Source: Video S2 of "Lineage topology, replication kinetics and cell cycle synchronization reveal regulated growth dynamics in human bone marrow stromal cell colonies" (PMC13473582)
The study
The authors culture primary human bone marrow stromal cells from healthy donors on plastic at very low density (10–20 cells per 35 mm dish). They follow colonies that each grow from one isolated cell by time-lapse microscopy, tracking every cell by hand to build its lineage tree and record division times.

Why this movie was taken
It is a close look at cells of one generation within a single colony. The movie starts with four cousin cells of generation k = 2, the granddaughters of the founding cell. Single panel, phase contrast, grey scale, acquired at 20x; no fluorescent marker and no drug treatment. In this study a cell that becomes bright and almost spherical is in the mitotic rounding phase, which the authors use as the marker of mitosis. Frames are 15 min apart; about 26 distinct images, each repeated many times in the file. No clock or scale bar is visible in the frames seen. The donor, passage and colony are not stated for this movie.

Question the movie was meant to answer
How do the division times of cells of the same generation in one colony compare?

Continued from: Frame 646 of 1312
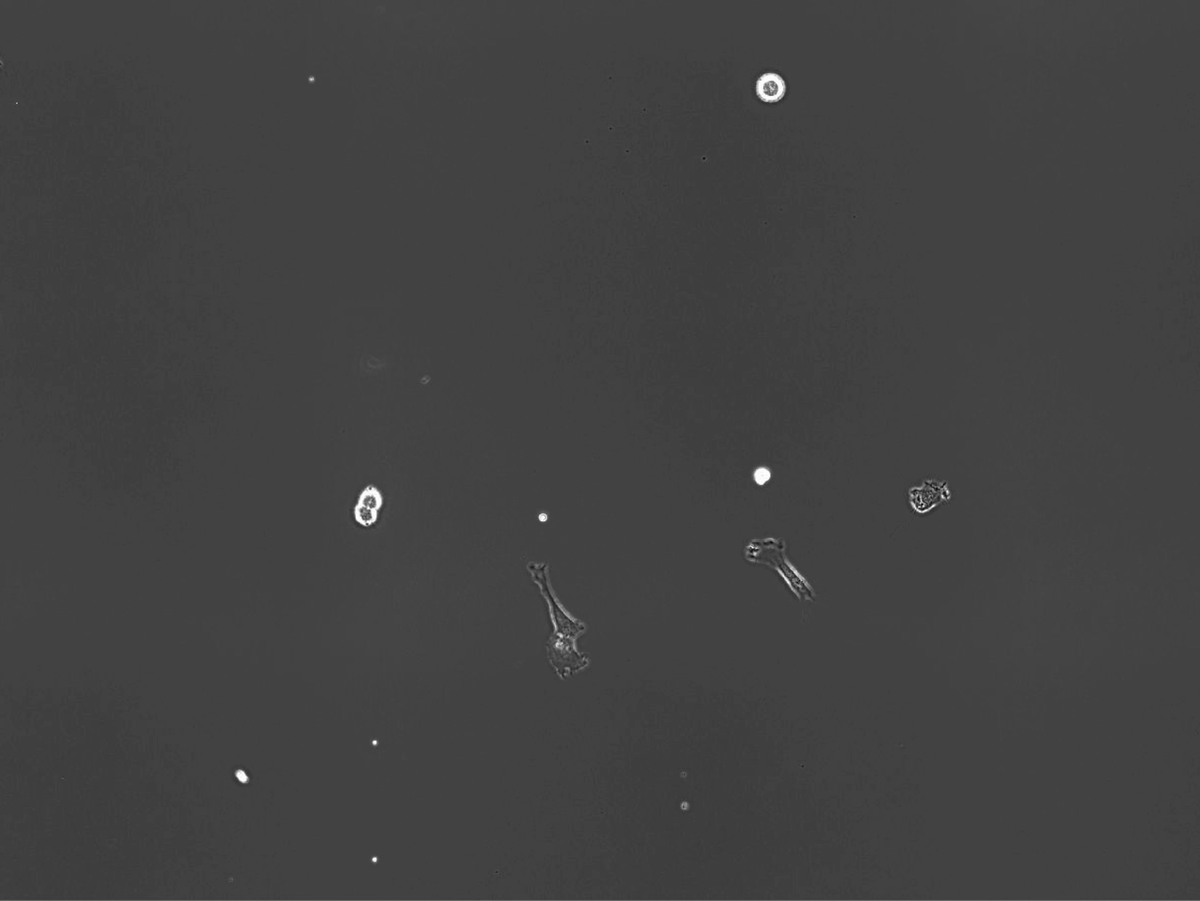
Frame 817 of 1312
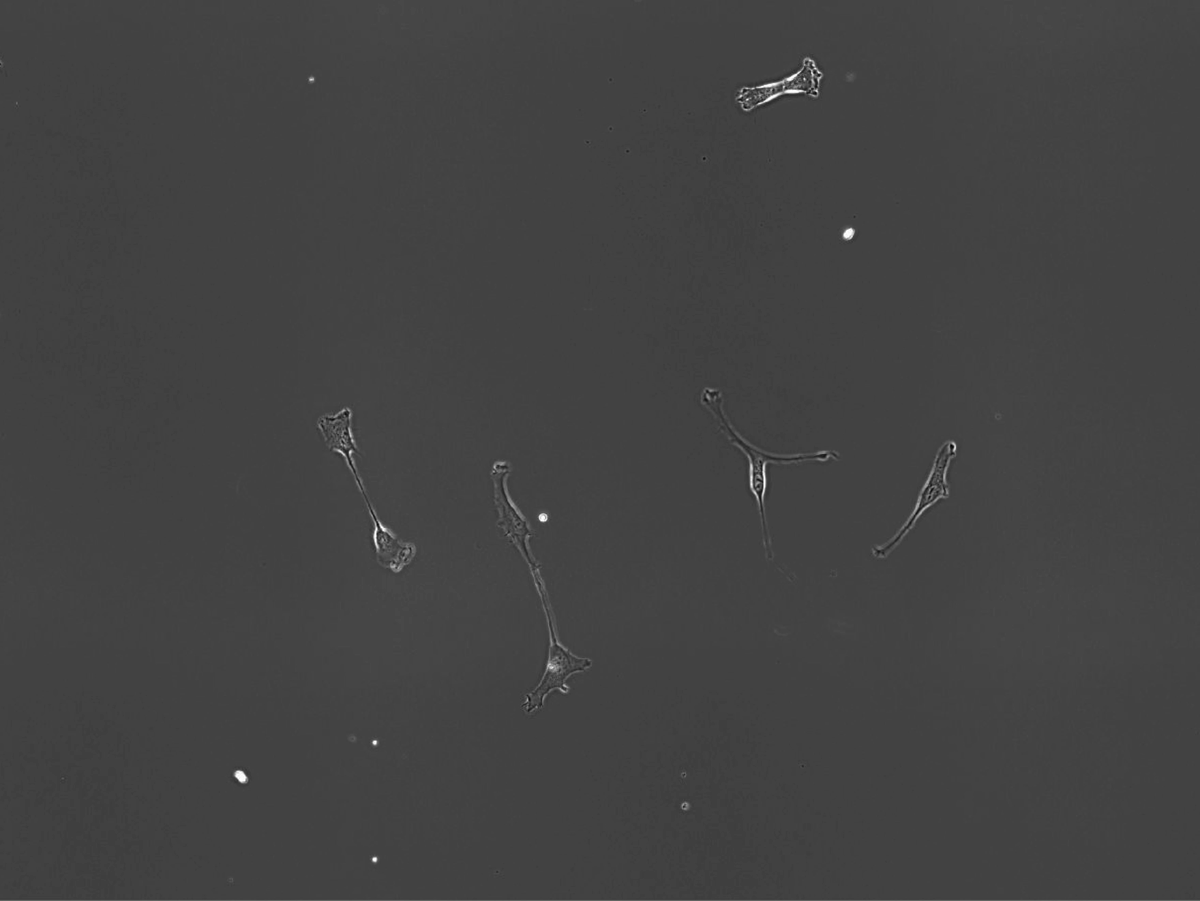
The isolated cell has completed cleavage, so all four cousins have now split and produced eight generation-3 cells, with only about 75 min between the first and last cleavage. Its sphere pinched into two lobes, then one daughter began flattening a step ahead of its sister. Both are now spread, with ruffled outer ends and a shared waist, so abscission is probably incomplete. It stayed bright and rounded for three images, two of them after the furrow appeared, whereas the other three cousins had flattened by the image after cleavage. The difference therefore seems to lie in slower readhesion rather than a longer wait before cleavage, though 15-min sampling is coarse.

The bow-shaped cell's daughters respread within about one step and are crawling apart, drawing their link into a thin strand. The middle cell's daughters now form two distinct bodies along a longer strand; the "long arm" noted earlier was probably one daughter moving out. Traction may thin these bridges, but its effect on the final cut is unclear: tension delays ESCRT-dependent abscission in HeLa cells (PMC9730121), while in fibroblasts recovering from suspension it can rupture the bridge (PMC5823655).

The first cousin's fan-fronted daughter has split its front into two long arms, probably competing actin-driven edges, while its sister has become a spindle.

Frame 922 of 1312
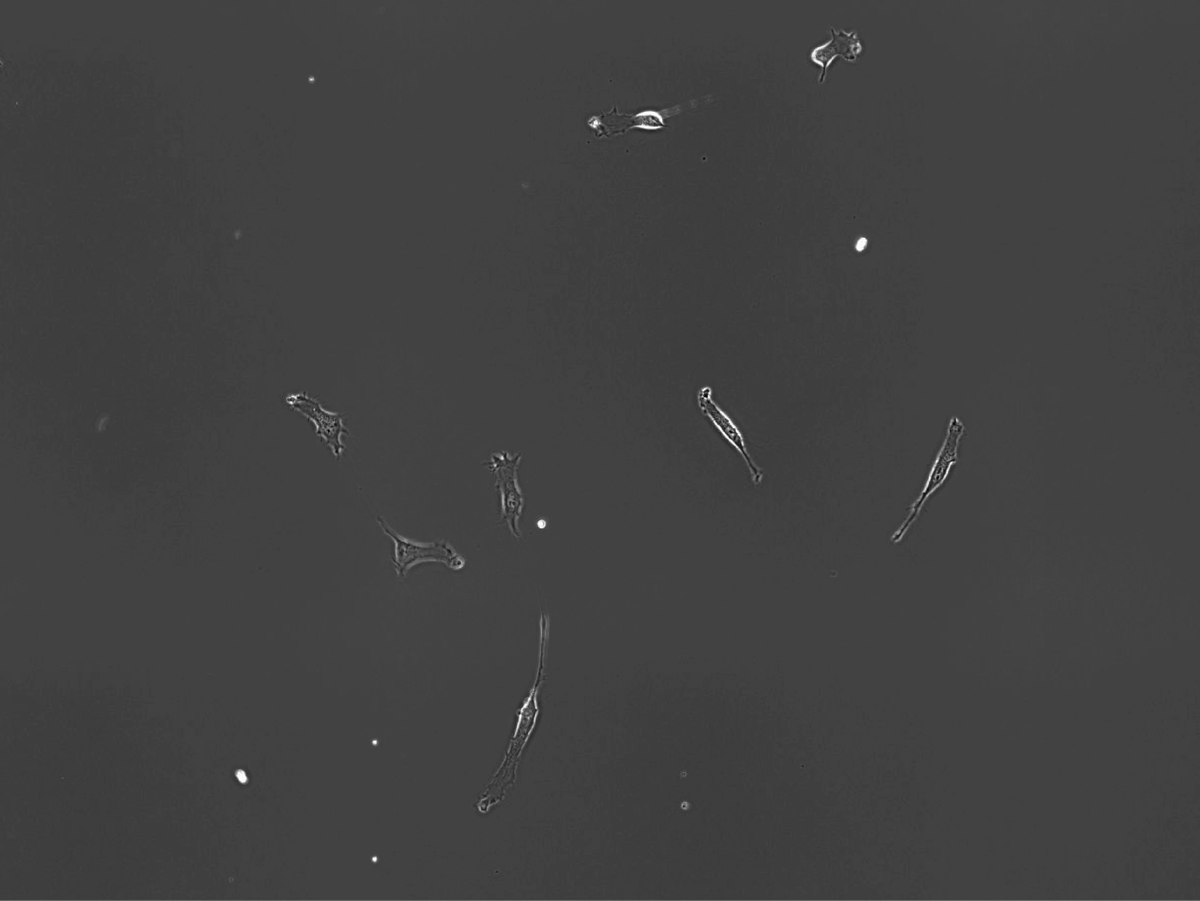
The last three sister pairs have pulled their thick links apart, so all eight generation-3 cells now stand as separate bodies in early interphase. Final separation cannot be ordered for every pair. The bow-shaped cell's daughters lost their thick strand first, but fine fibres still run from each sister toward a small dense dot between them, possibly a midbody or its remnant. They may therefore still be joined, or the fibres may be retraction fibres left on the plastic. The middle cell's daughters, formed one step earlier, kept a thick strand one step longer, and no thread now crosses their gap.

Counting from cleavage to loss of the thick strand, three pairs took about 60 min and the middle cell's pair, with the longest strand, about 90 min.

The isolated cell's daughters pulled in opposite directions, stretching their waist into a strand that then vanished. Both now have thick, bright rear bodies, and one trails fine fibres, which fits recoil and tail release. The middle cell's lower daughter keeps a long tail toward its sister, who has only a stub, suggesting the break lay nearer the sister.

The first cousin's forked daughter has resorbed its tail and drawn its body into the line of its two arms. One tip held while the other end shifted, leaving a simple spindle.

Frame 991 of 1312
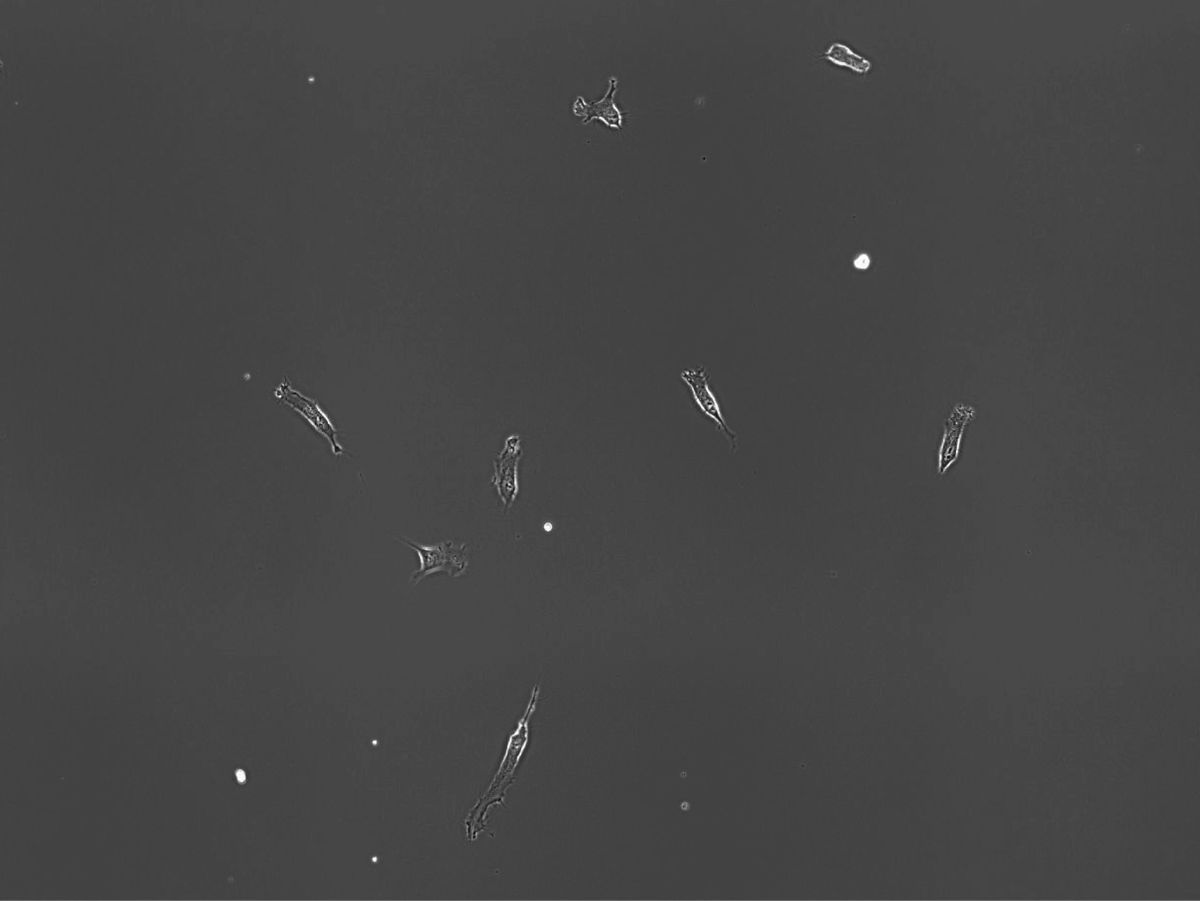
All eight generation-3 cells are in early interphase and dispersing, and none has rounded again. In each pair the sisters' bodies have moved further apart within about one 15-min step, so their migration still reflects the opposed polarity set up at division. The bow-shaped cell's daughters have lost the fine threads that ran toward each other: the small dot now lies near one sister with empty plastic on the other side, so this pair has probably finished separating. The middle cell's lower daughter has pulled in much of its long tail while its front advanced away from its sister. The sister moved the other way, which makes a hidden persistent bridge less likely.

The first cousin's daughters show the same cycle: one has released its long rear process and shortened, and the other has fanned out a ruffled front ahead of a tapering tail. Actin probably pushes these fronts while myosin and adhesion disassembly free the rears.

The isolated cell's daughters have both lost their bright, thick rear bodies, probably by flattening. One has also lost its trailing fibres and sprouted a side arm, so it may be repolarising. One of the bow-shaped cell's daughters has lengthened into a spindle, while its sister's rear is drawn into a concave edge between two anchored points.

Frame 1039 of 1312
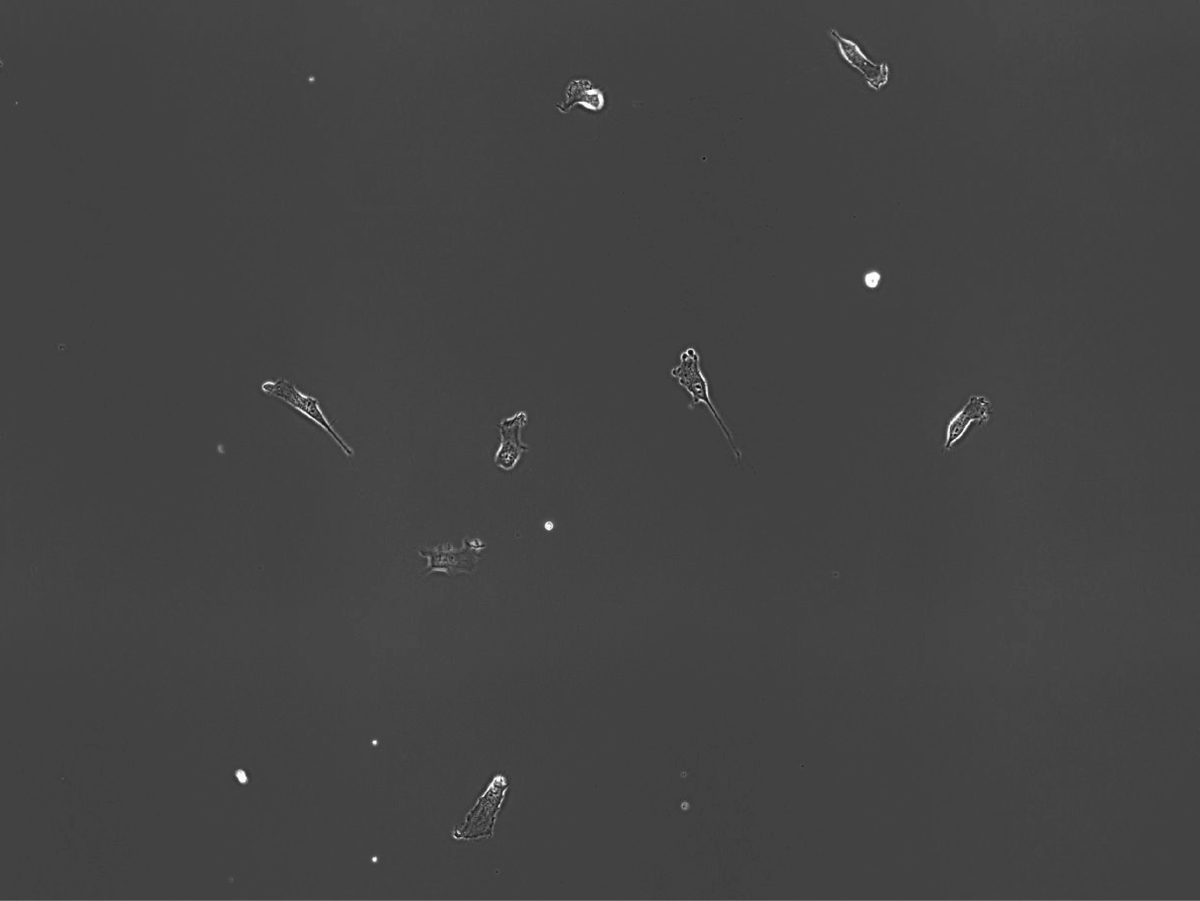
All eight generation-3 cells remain in early interphase and migrating, and within about one 15-min step they occupy different phases of the same crawl. The first cousin's fan-fronted daughter is in traction: its front and nucleus moved forward while its tail tip stayed put, drawing the rear into a long, thin process. The rounded knobs at its front could be blebs or folded ruffles. The spindle on the opposite side of the colony has likewise stretched a thin tail behind its advancing body.

The longest cell has passed the next phase. It lost its long rear process and became a short wedge, while its broad end stayed nearly in place, as expected when rear adhesions fail and myosin pulls in the tail. The concave-rear daughter has lost that taut edge and flattened into a ragged sheet, edging forward.

The three-armed daughter withdrew an arm and thickened along a bright, curved rim. So soon after birth, this is probably contraction during repolarisation, not mitotic rounding.

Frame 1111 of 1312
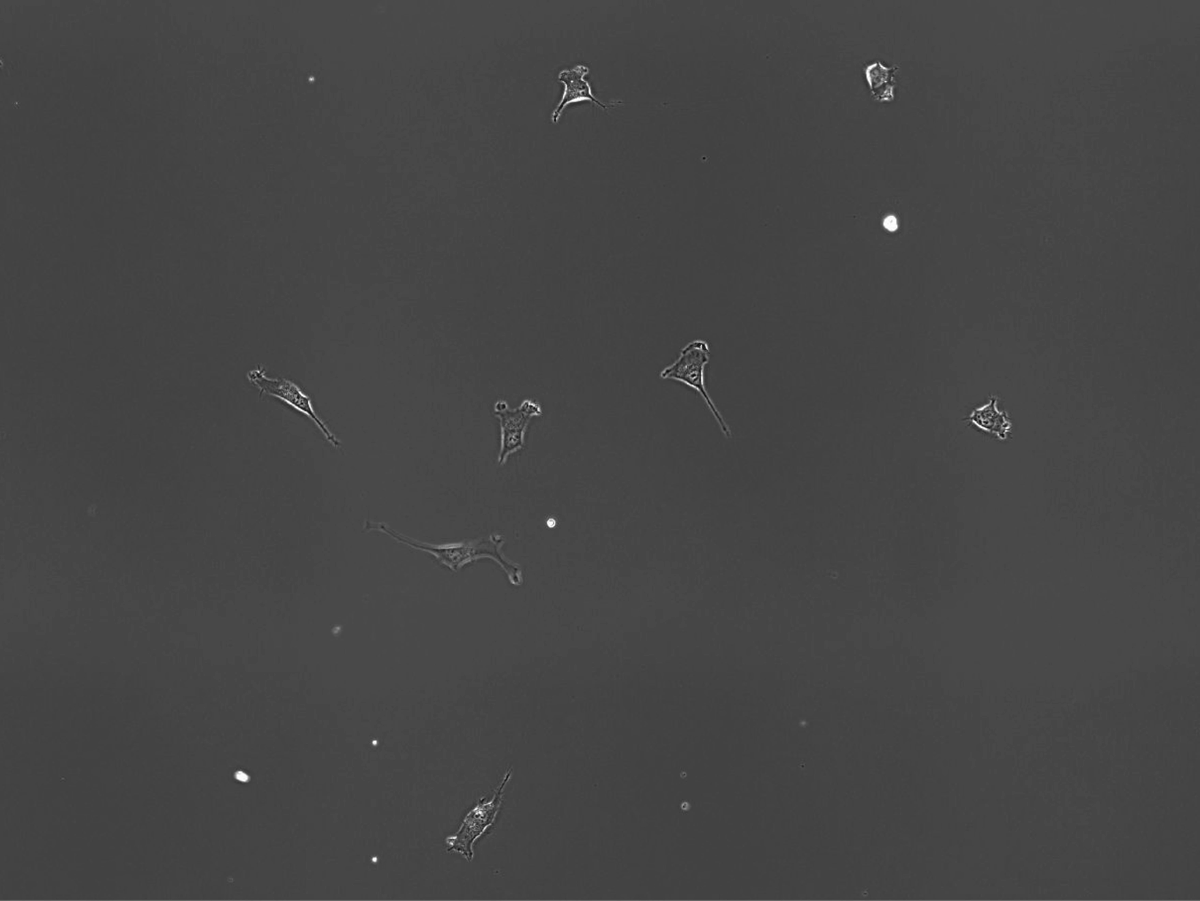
All eight generation-3 cells remain in early interphase and none is rounding for mitosis. The three-armed daughter has lost its thick bright rim and respread on several arms, with a taut concave edge between two of them, which supports my reading of contraction during repolarisation.

The ragged sheet changed fastest: within about one 15-min step it sent long processes out on opposite sides of a very flat body, roughly doubling its length. Actin probably drove the tips out, with microtubules supporting the shafts, but with two opposed ends it has no clear front yet.

The first cousin's fan-fronted daughter has replaced its knobs with a ruffled cap and a side point, while its tail tip has begun to slip forward. The wedge-shaped cell is back in traction, its front advancing from a held, thinning tail. Two outlying spindles have instead drawn in their tapered ends and become compact and spiky, probably between polarities. These relatives divided close together, yet their crawling is not synchronised.

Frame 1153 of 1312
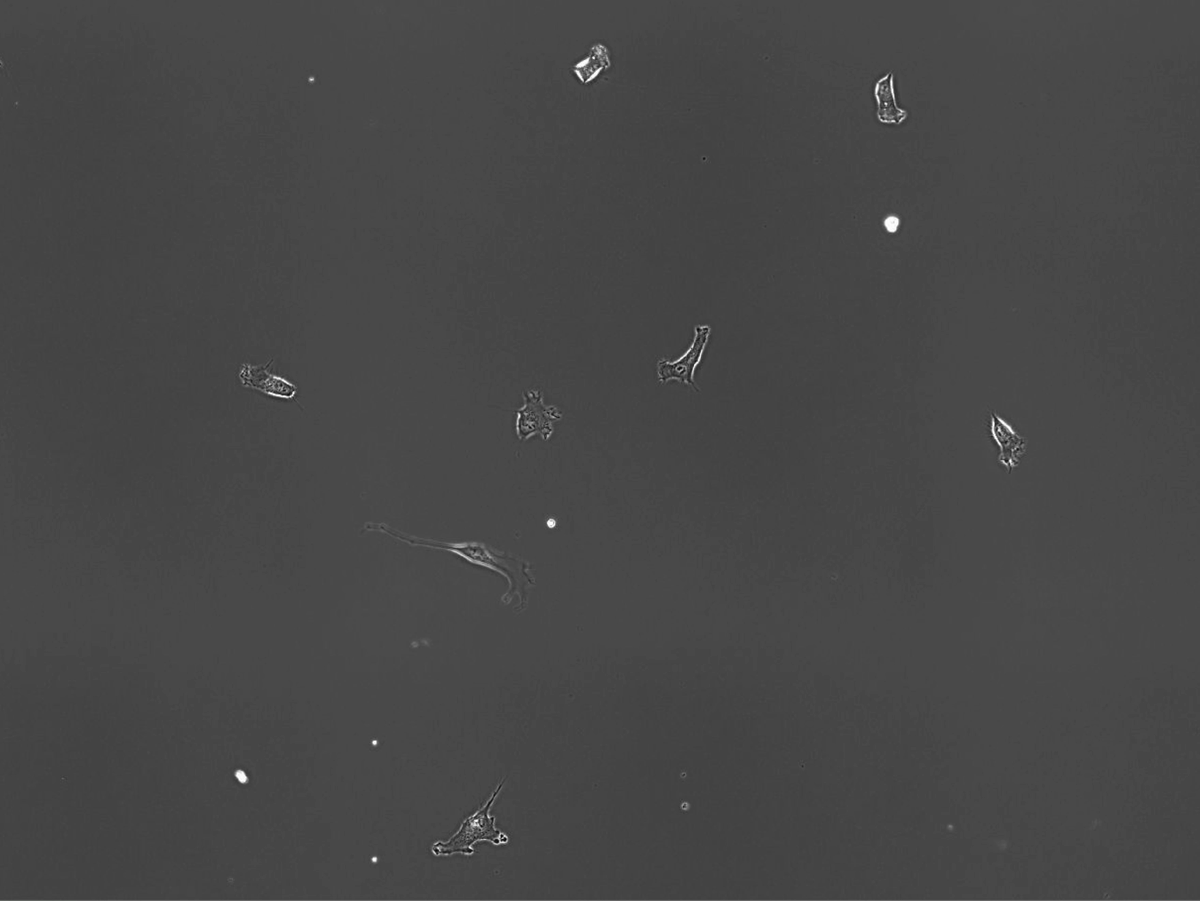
All eight generation-3 cells remain in early interphase, and within about one 15-min step four of them have let go of their rears. The first cousin's fan-fronted daughter has lost its long tail, leaving a short spike and a fine fibre. Its side point has broadened into a ruffled edge near the nucleus, so release is probably coupled to a change of direction. The three-armed daughter has pulled in both trailing arms and moved toward its ruffled end; its compact, bright-rimmed body is not a sphere and again fits contraction after release. Two others have also resorbed their tails, one becoming a ruffled sheet without a clear front.

The two compact outlying cells have re-elongated, with one broader end each, ending their pause between polarities. The flat, two-ended cell has begun to choose a front: one tip holds while its nucleus moves toward the other, fanned end. The lowest cell keeps its tail while its front forks. Four releases coinciding may be chance, since the others are in different phases.

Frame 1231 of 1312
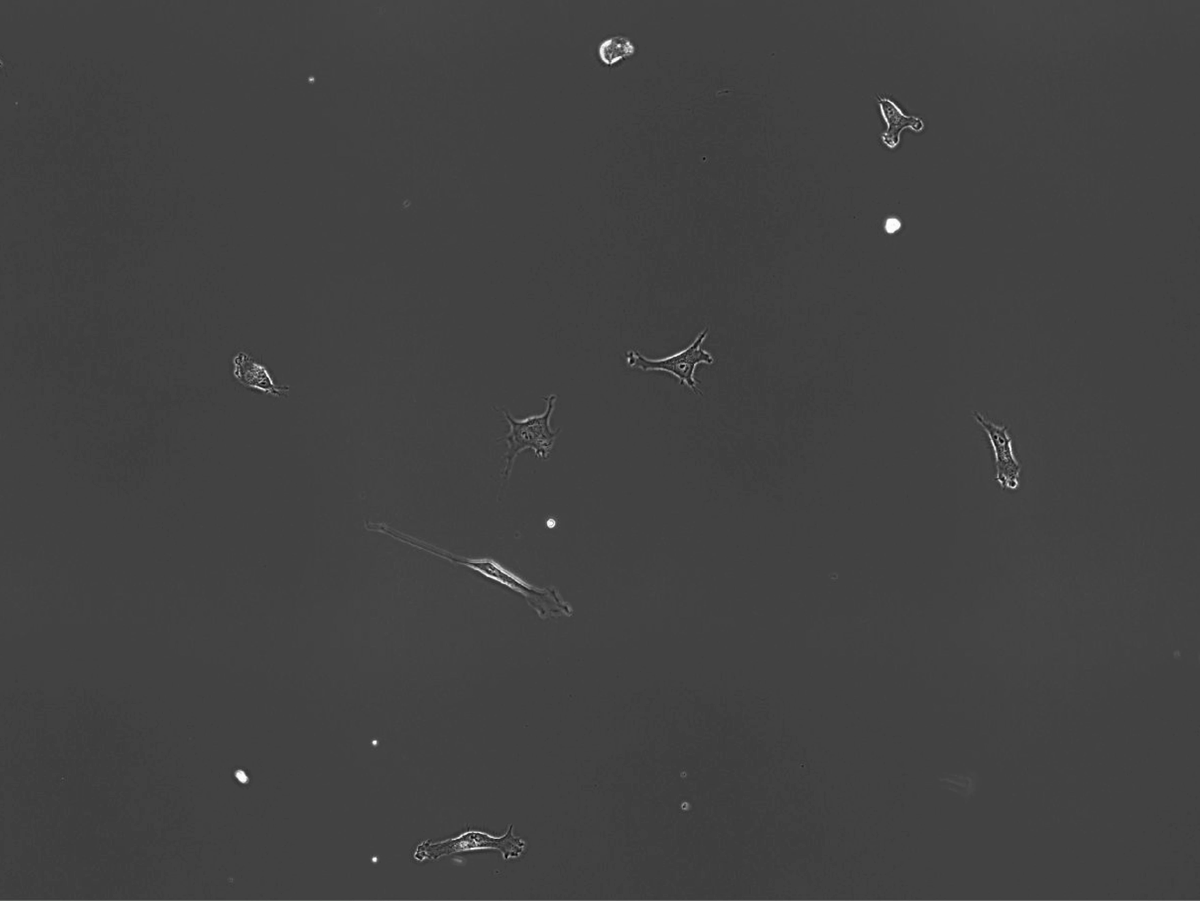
All eight generation-3 cells remain in early interphase, and within about one 15-min step the flat, two-ended cell has confirmed its choice of front. Its fanned end and nucleus have advanced together while the opposite tip has stayed anchored, so the body now forms a nearly straight line. This suggests adhesions at both ends are bearing traction.

The lowest cell has released its tail, and its two fork arms have become opposed ends with the nucleus between them. That leaves it without a clear front, the same route an earlier forked relative took to a spindle. The ruffled sheet has flattened further into a star with concave edges, and its neighbour has sent out a long new arm, so both are probably exploring several directions.

The bright-rimmed cell at the colony's edge has contracted further into an oval with a thick crescent behind a granular front. Little more than two hours after its mother cleaved, this is more likely contraction during migration than mitotic rounding.

